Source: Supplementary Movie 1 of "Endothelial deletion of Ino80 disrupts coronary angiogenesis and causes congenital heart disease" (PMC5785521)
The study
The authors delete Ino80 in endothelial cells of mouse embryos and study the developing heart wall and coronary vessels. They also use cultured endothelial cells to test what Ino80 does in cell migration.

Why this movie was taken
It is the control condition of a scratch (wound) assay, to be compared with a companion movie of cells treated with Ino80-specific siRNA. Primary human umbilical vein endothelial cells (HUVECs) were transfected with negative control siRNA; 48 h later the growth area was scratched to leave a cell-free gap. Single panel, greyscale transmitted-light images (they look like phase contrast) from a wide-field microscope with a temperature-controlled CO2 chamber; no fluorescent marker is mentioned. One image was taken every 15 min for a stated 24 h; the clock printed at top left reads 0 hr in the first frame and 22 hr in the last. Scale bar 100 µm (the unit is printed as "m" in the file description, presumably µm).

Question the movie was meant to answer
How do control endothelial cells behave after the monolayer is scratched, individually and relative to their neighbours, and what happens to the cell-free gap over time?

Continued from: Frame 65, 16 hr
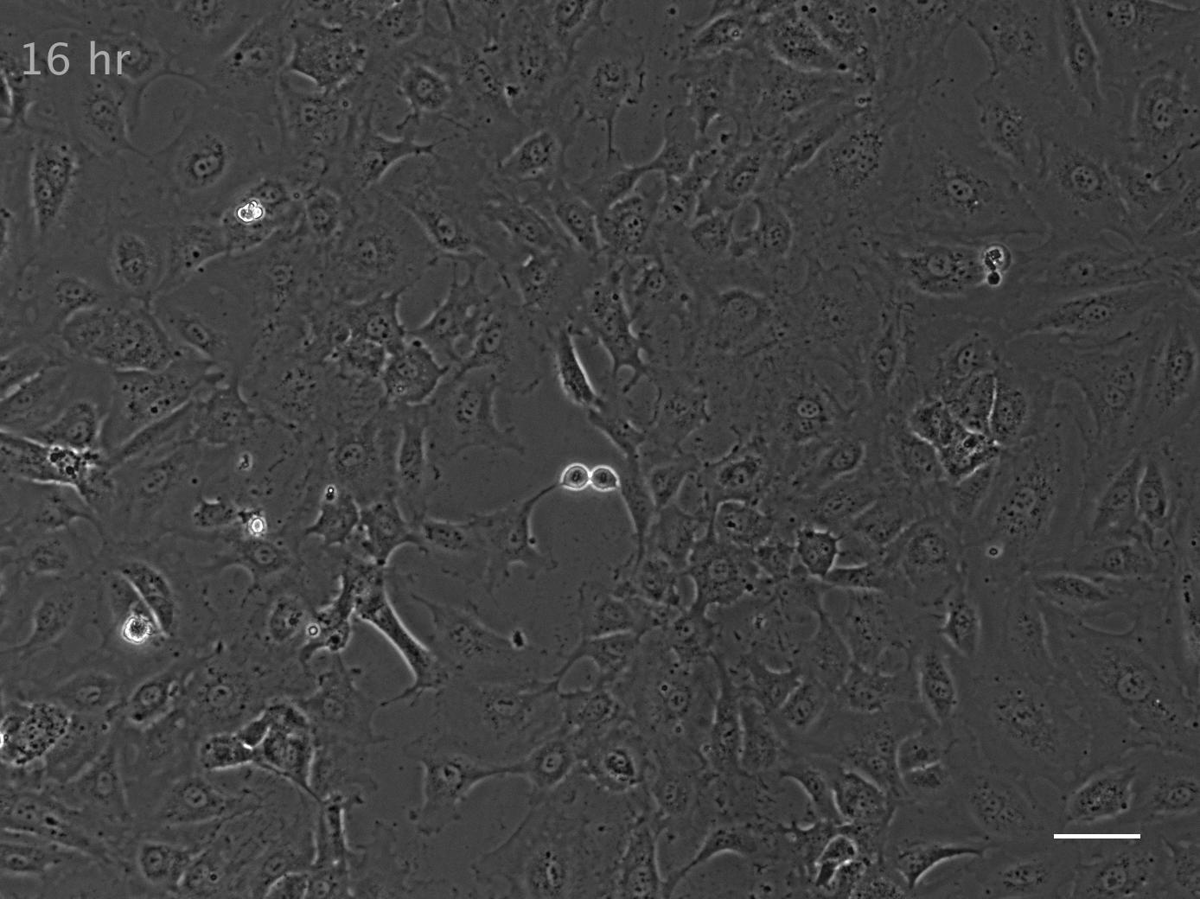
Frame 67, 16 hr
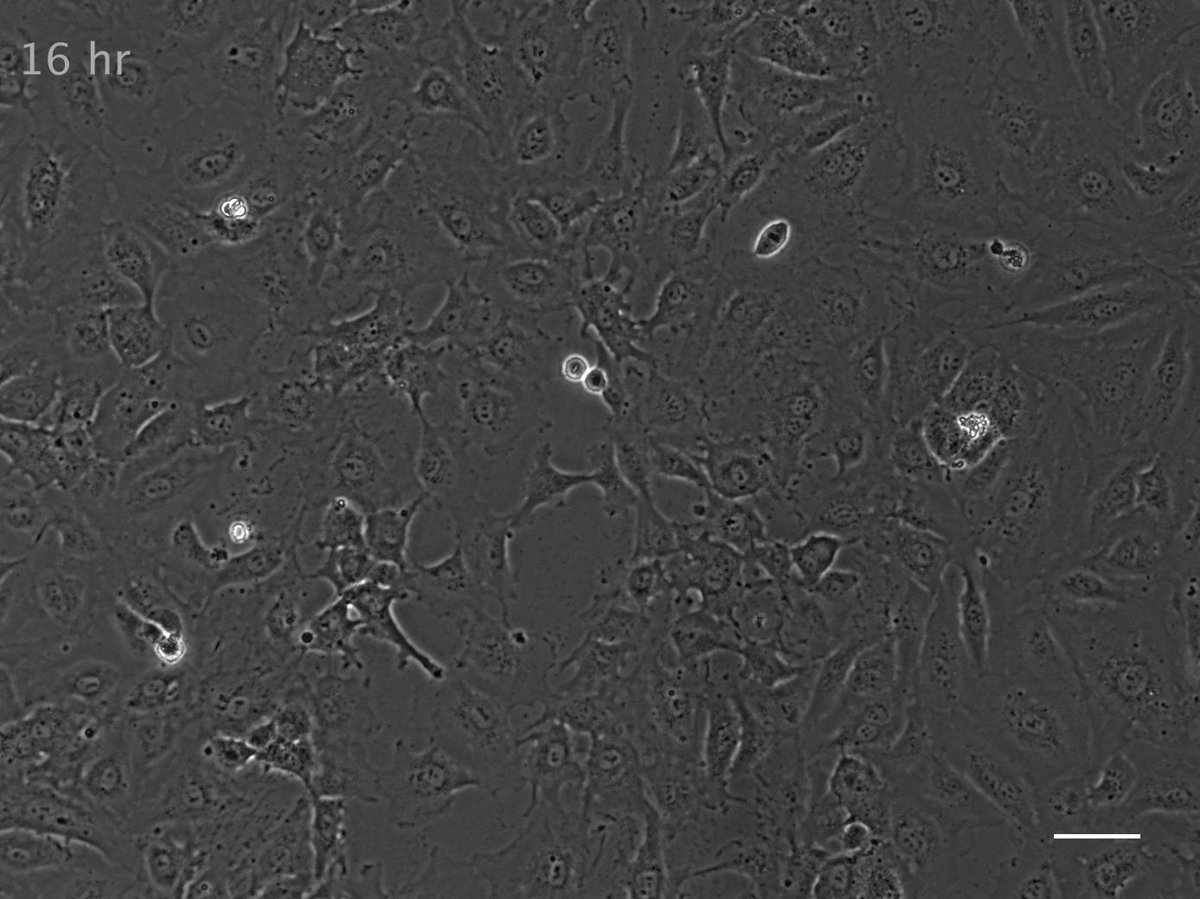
Division is now supplying cells to the bridge over the persistent pocket without closing it. Within about 30 min the two refractile daughters flatten into branched cells still linked to each other and to the pocket's borders, which supports reading them as products of mitosis. Their re-adhesion probably restores traction on both sides, but the space beneath stays roughly 0.12–0.15 mm across.

Just above, the contracted, elongated cell rounds and splits into a refractile pair, and another cell deeper in the sheet that advanced first rounds into a bright ellipse, probably in mitosis. Losing and regaining adhesion during division may briefly loosen this young junction.

Left of and below the pocket, a stretched cell draws in its broad foot and narrows to a blunt tip, consistent with local adhesion loss and contraction. In the compact cluster in the opposite sheet, one body turns granular and refractile, possibly an early death, though brief contraction is not excluded.

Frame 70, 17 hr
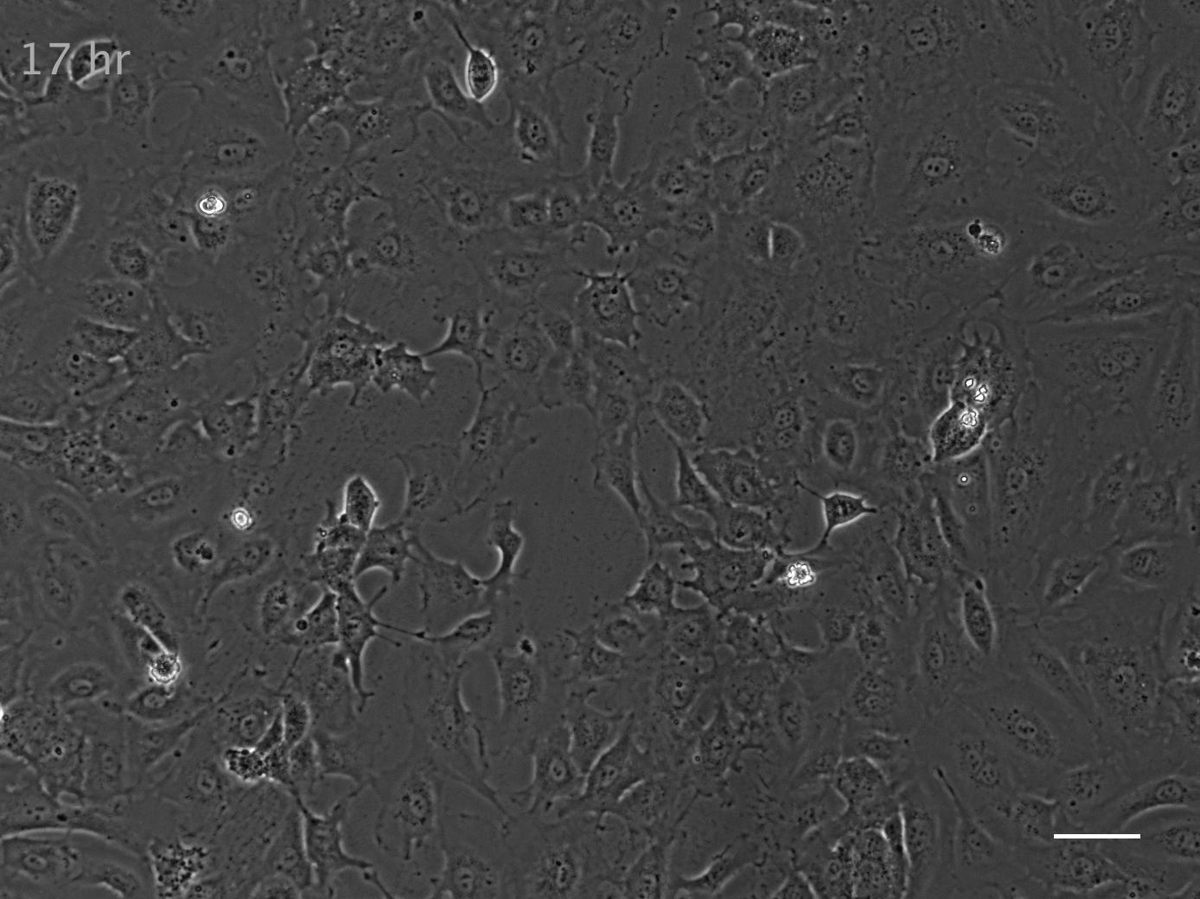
The young junction gives way at its weakest point: the daughter-cell bridge parts, so the persistent pocket opens upward instead of closing. The bridge is still drawn out a quarter-hour in, then separates. One daughter becomes a narrow cell linked by a thin process to the once-lagging sheet, and the bare space is now roughly 0.25 mm long. Re-adhesion after division therefore did not secure this bridge. Traction exceeding immature contacts could explain the break, as could the daughters migrating apart. Left of and below the pocket, the blunt-footed cell draws in its foot and extends new thin branches, so its retraction was remodelling.

The bright ellipse was mitotic: it splits within about 15 min and its daughters are largely flat by 17 hr. The refractile pair above the bridge also re-spreads. Near the top another cell rounds, probably for division.

Death continues too. In the compact cluster the granular body separates into several refractile pieces, favouring apoptosis, and a cell right of the pocket becomes rounded and lobed without re-spreading.

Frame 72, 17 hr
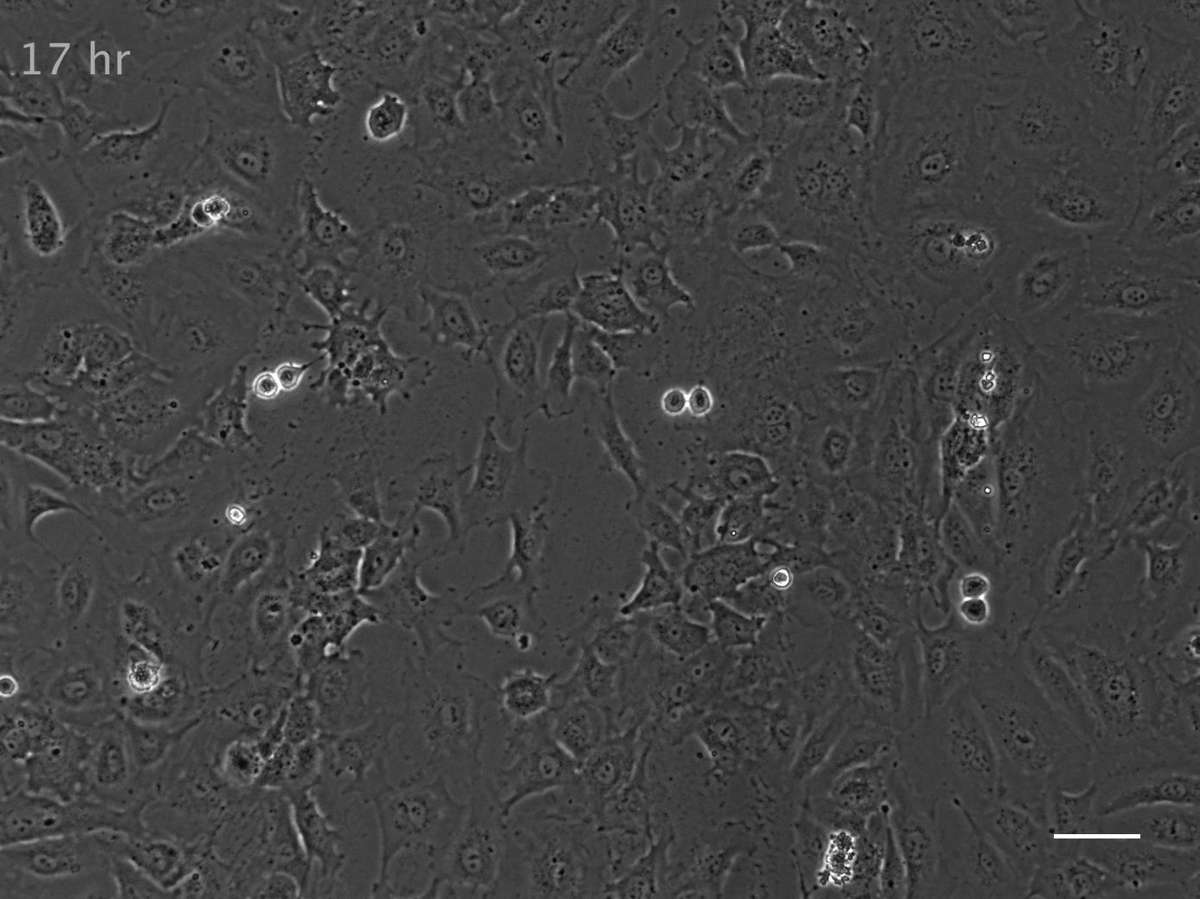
Division dominates this half hour, and the cells around the remaining bare spaces trade adhesion for mitosis just where the sheet is weakest. Beside the central pocket, a flat cell rounds within about 15 min and splits into a refractile pair in the next 15; a cell deeper in the sheet on that side follows the same course. Above the left-hand cluster, a contracted, elongated cell probably becomes the third pair, still tethered to its neighbour by a thin process. The cell that was rounding near the top also splits and re-spreads, and the contracted cell at the left border of the pocket probably does too.

New cells do not yet mean closure. The thin bridge from the stellate cell is lost as that cell draws in, and the central space stays about 0.1 mm wide, probably because detachment and contraction offset new spreading.

The lobed cell shrinks to a compact sphere, strengthening the case for apoptosis. Near the bottom, another cell turns granular and refractile, possibly dying.

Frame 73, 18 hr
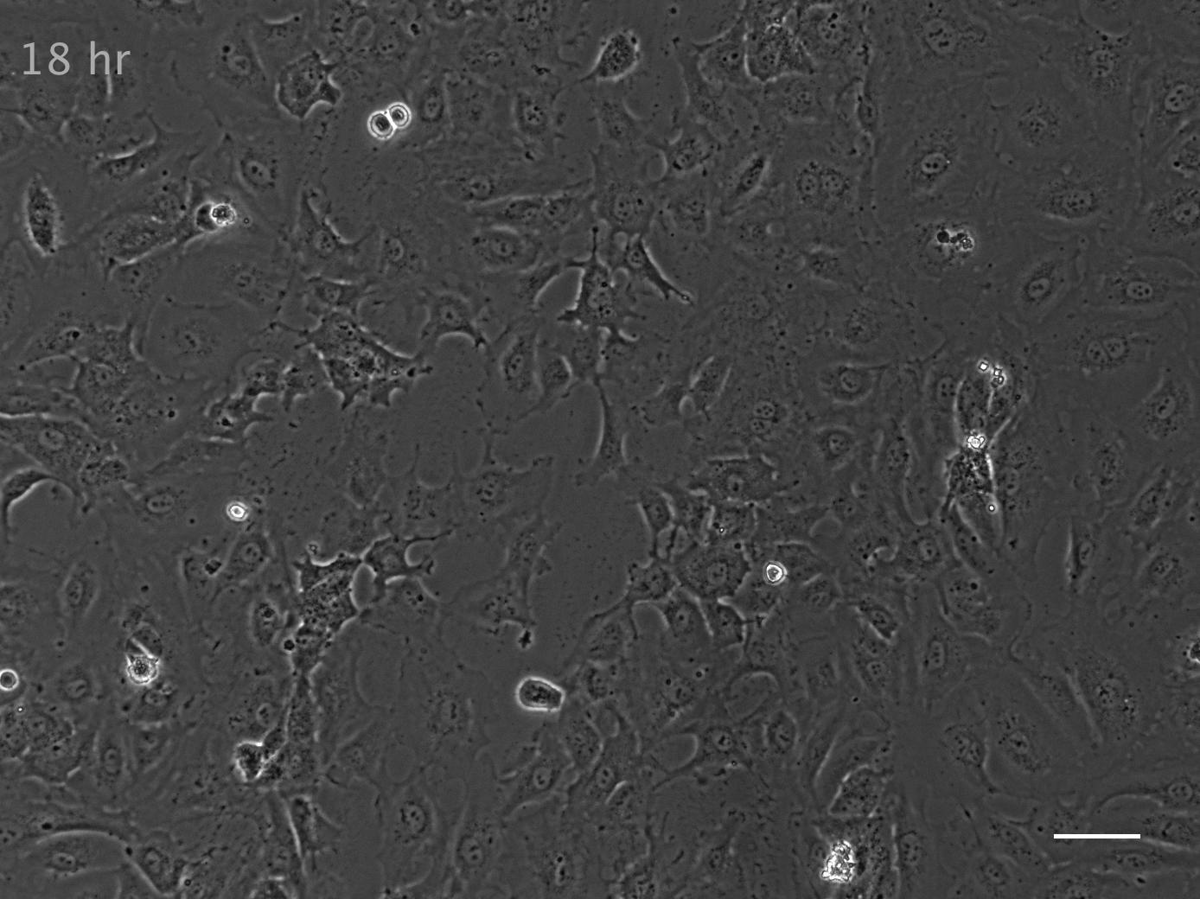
Mitosis and re-adhesion now turn over quickly, and the cells around the central space flatten more than they advance. All three refractile daughter pairs have re-spread, including the pair right of the pocket, which lies as two slender flat cells side by side; this confirms the uncertain pair above the left-hand cluster. Near the top, a second cell, which rounded up close to the daughters already re-spread there, now splits into a refractile pair, and another nearby contracts. A contracted cell below the pocket rounds into a bright ellipse, probably entering mitosis.

At the pocket's lower left border, cells exchange narrow, arched shapes for broad, thin lamellae, consistent with Rac-driven spreading. Above it, though, a cell contracts into a stellate form and opens small spaces beside itself. The pocket therefore stays about 0.1 mm wide.

The granular cell near the bottom condenses into a refractile clump, strengthening the case for death.

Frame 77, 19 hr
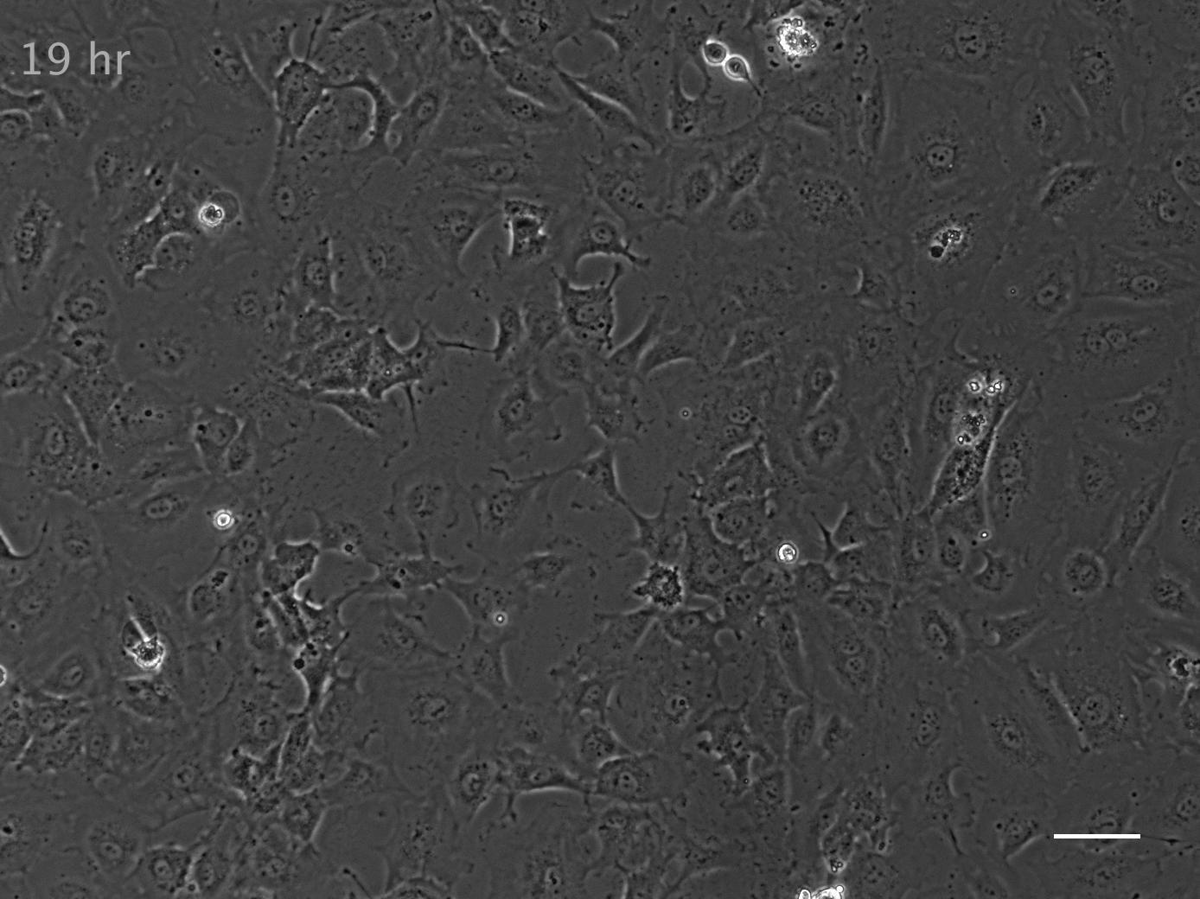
The endothelial cells rebuild bridges across the central space, closing parts of it while young contacts elsewhere give way. A stellate cell inside the pocket shows within 15 min, reaches out with thin arms, then flattens broadly by 19 hr. Above it, branched cells from both sides now form a chain across the space, probably by protrusion and renewed adhesion; whether VE-cadherin junctions hold them is not visible. Bare spaces about 0.1 mm across persist beneath this chain and above it. Higher up, a stellate cell of the once-lagging sheet sends a thin process to its neighbour. The cell column to the left loosens into narrow, arched cells around a new opening, as expected if contraction exceeds adhesion.

The bright ellipse below the pocket was mitotic: it splits within 15 min and its daughters re-spread over the next 15–30. Two cells near the top divide in succession. Beside them, a cell becomes a granular, refractile clump, possibly dying, and the older compact sphere still fails to re-spread.

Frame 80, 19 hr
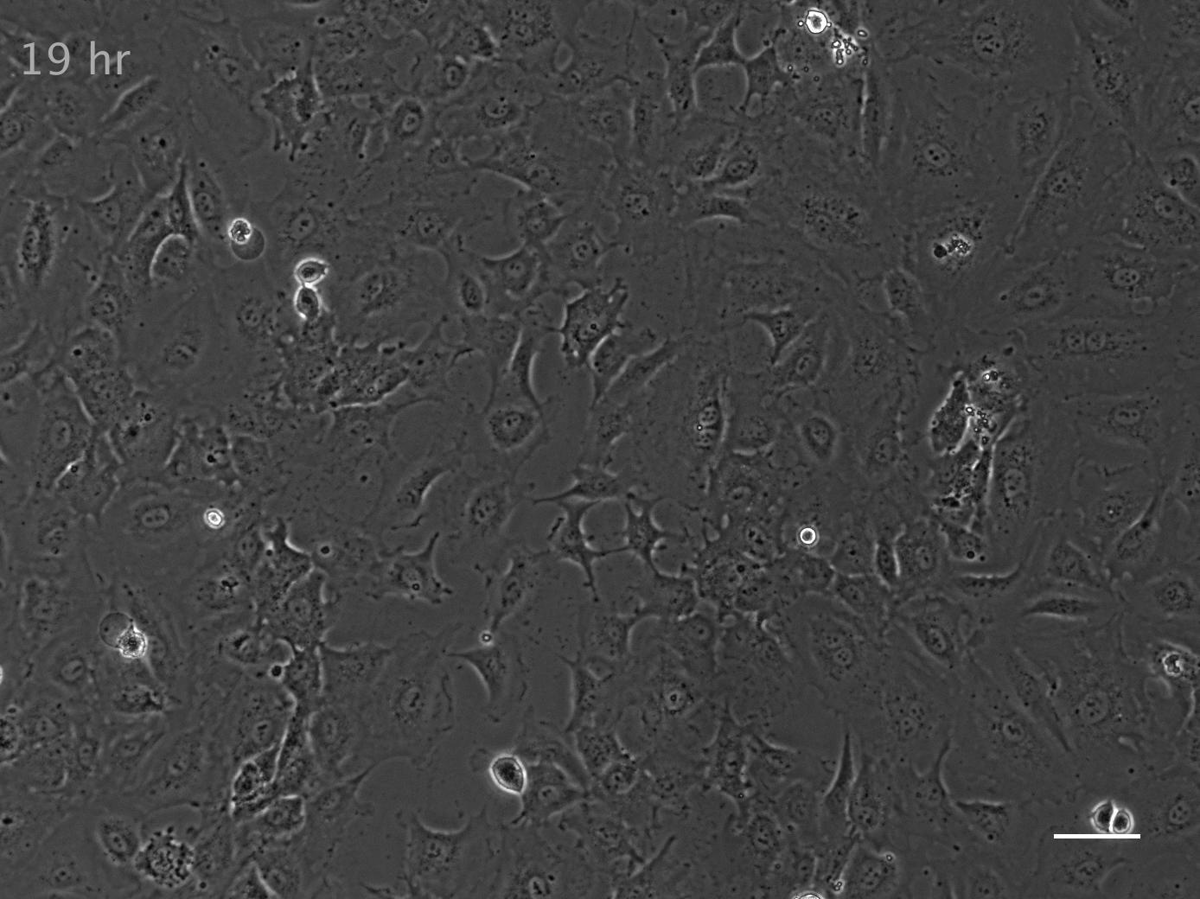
The young junction keeps trading attachments without sealing. In the chain across the central space, the upper cells first draw out into an arch, then shorten into two stellate cells joined by short arms. That suggests contraction balanced by renewed adhesion, and bare spaces up to about 0.1 mm persist around them. In the once-lagging sheet, the clustered cells lose their thin process to a neighbour and flatten together, while the column below broadens into part of its new opening.

Division remains frequent. The pair near the top re-spreads within 15 min. Above the left-hand cluster, a flat cell draws up into a tapered form over 15–30 min, then splits without being seen fully round. Near the lower right another rounds and cleaves; near the bottom one rounds, elongates but has not split.

In the once-lagging sheet, two old refractile bodies carry large, smooth blisters. One already had its blister; the other, lower down, swells one only now, suggesting late membrane failure after apoptosis. The compact sphere right of the central space keeps its shape without re-spreading. The granular clump near the top fragments, favouring death there too.

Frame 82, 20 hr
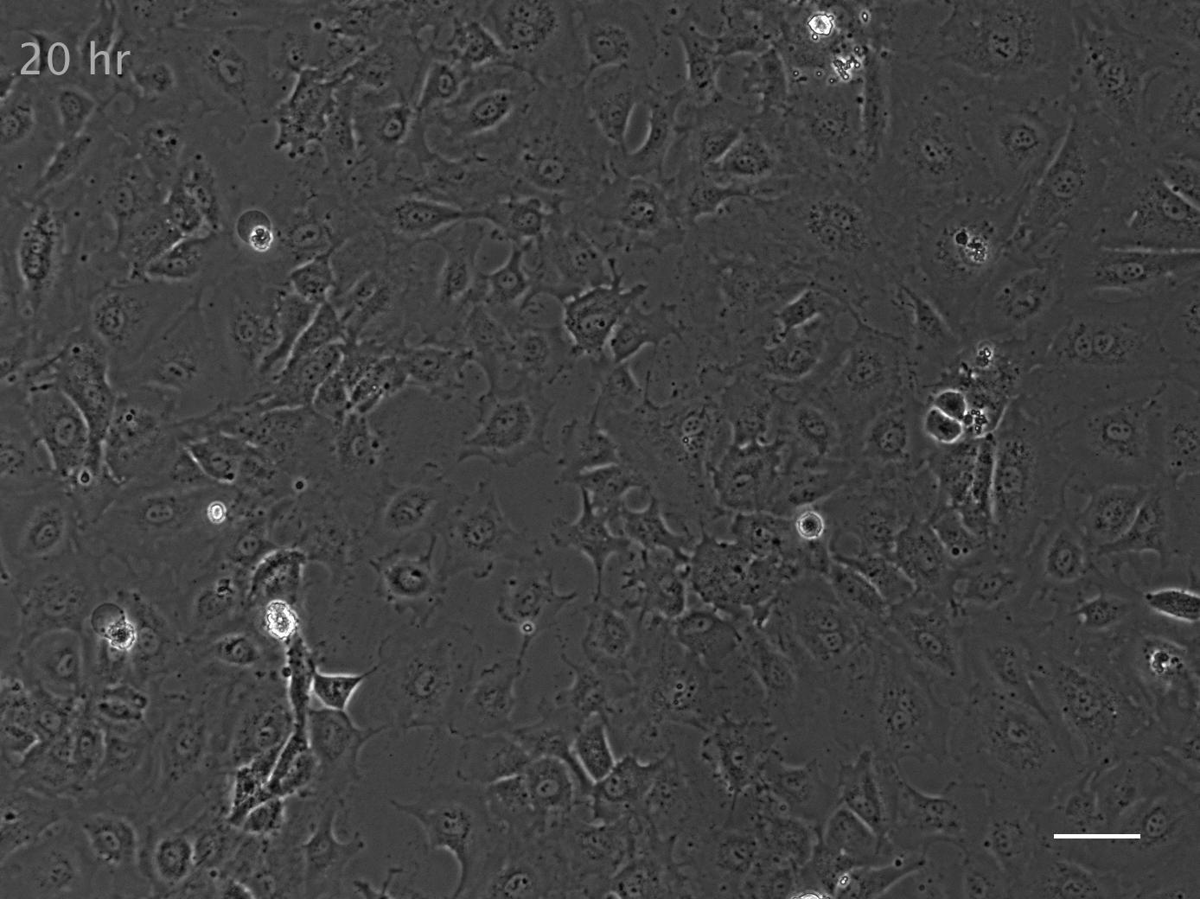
Death and division now sit side by side along the young junction, so the layer reworks itself without sealing. In the column left of the central space, a flat cell breaks into granular, bubble-like protrusions within about 15 min, then gathers into one refractile body by 30 min. That speed suits caspase-driven actomyosin blebbing in apoptosis. A neighbour below it contracts into a bright, arched form, and bare substrate lies beside them.

The refractile pair near the lower right flattens within 15 min, but the pair above the left-hand cluster is still part-contracted then and spreads over about 30 min. The rounded cell near the bottom gives way to flattened, branched cells, probably its daughters. In the compact cluster of the opposite sheet, a contracted cell rounds and then splits, so contraction there does not always mean death.

Around the central space, the cell with a long, arched neck shortens and broadens. Others flatten, but one link below thins to a narrow process, and bare patches up to about 0.1 mm remain.

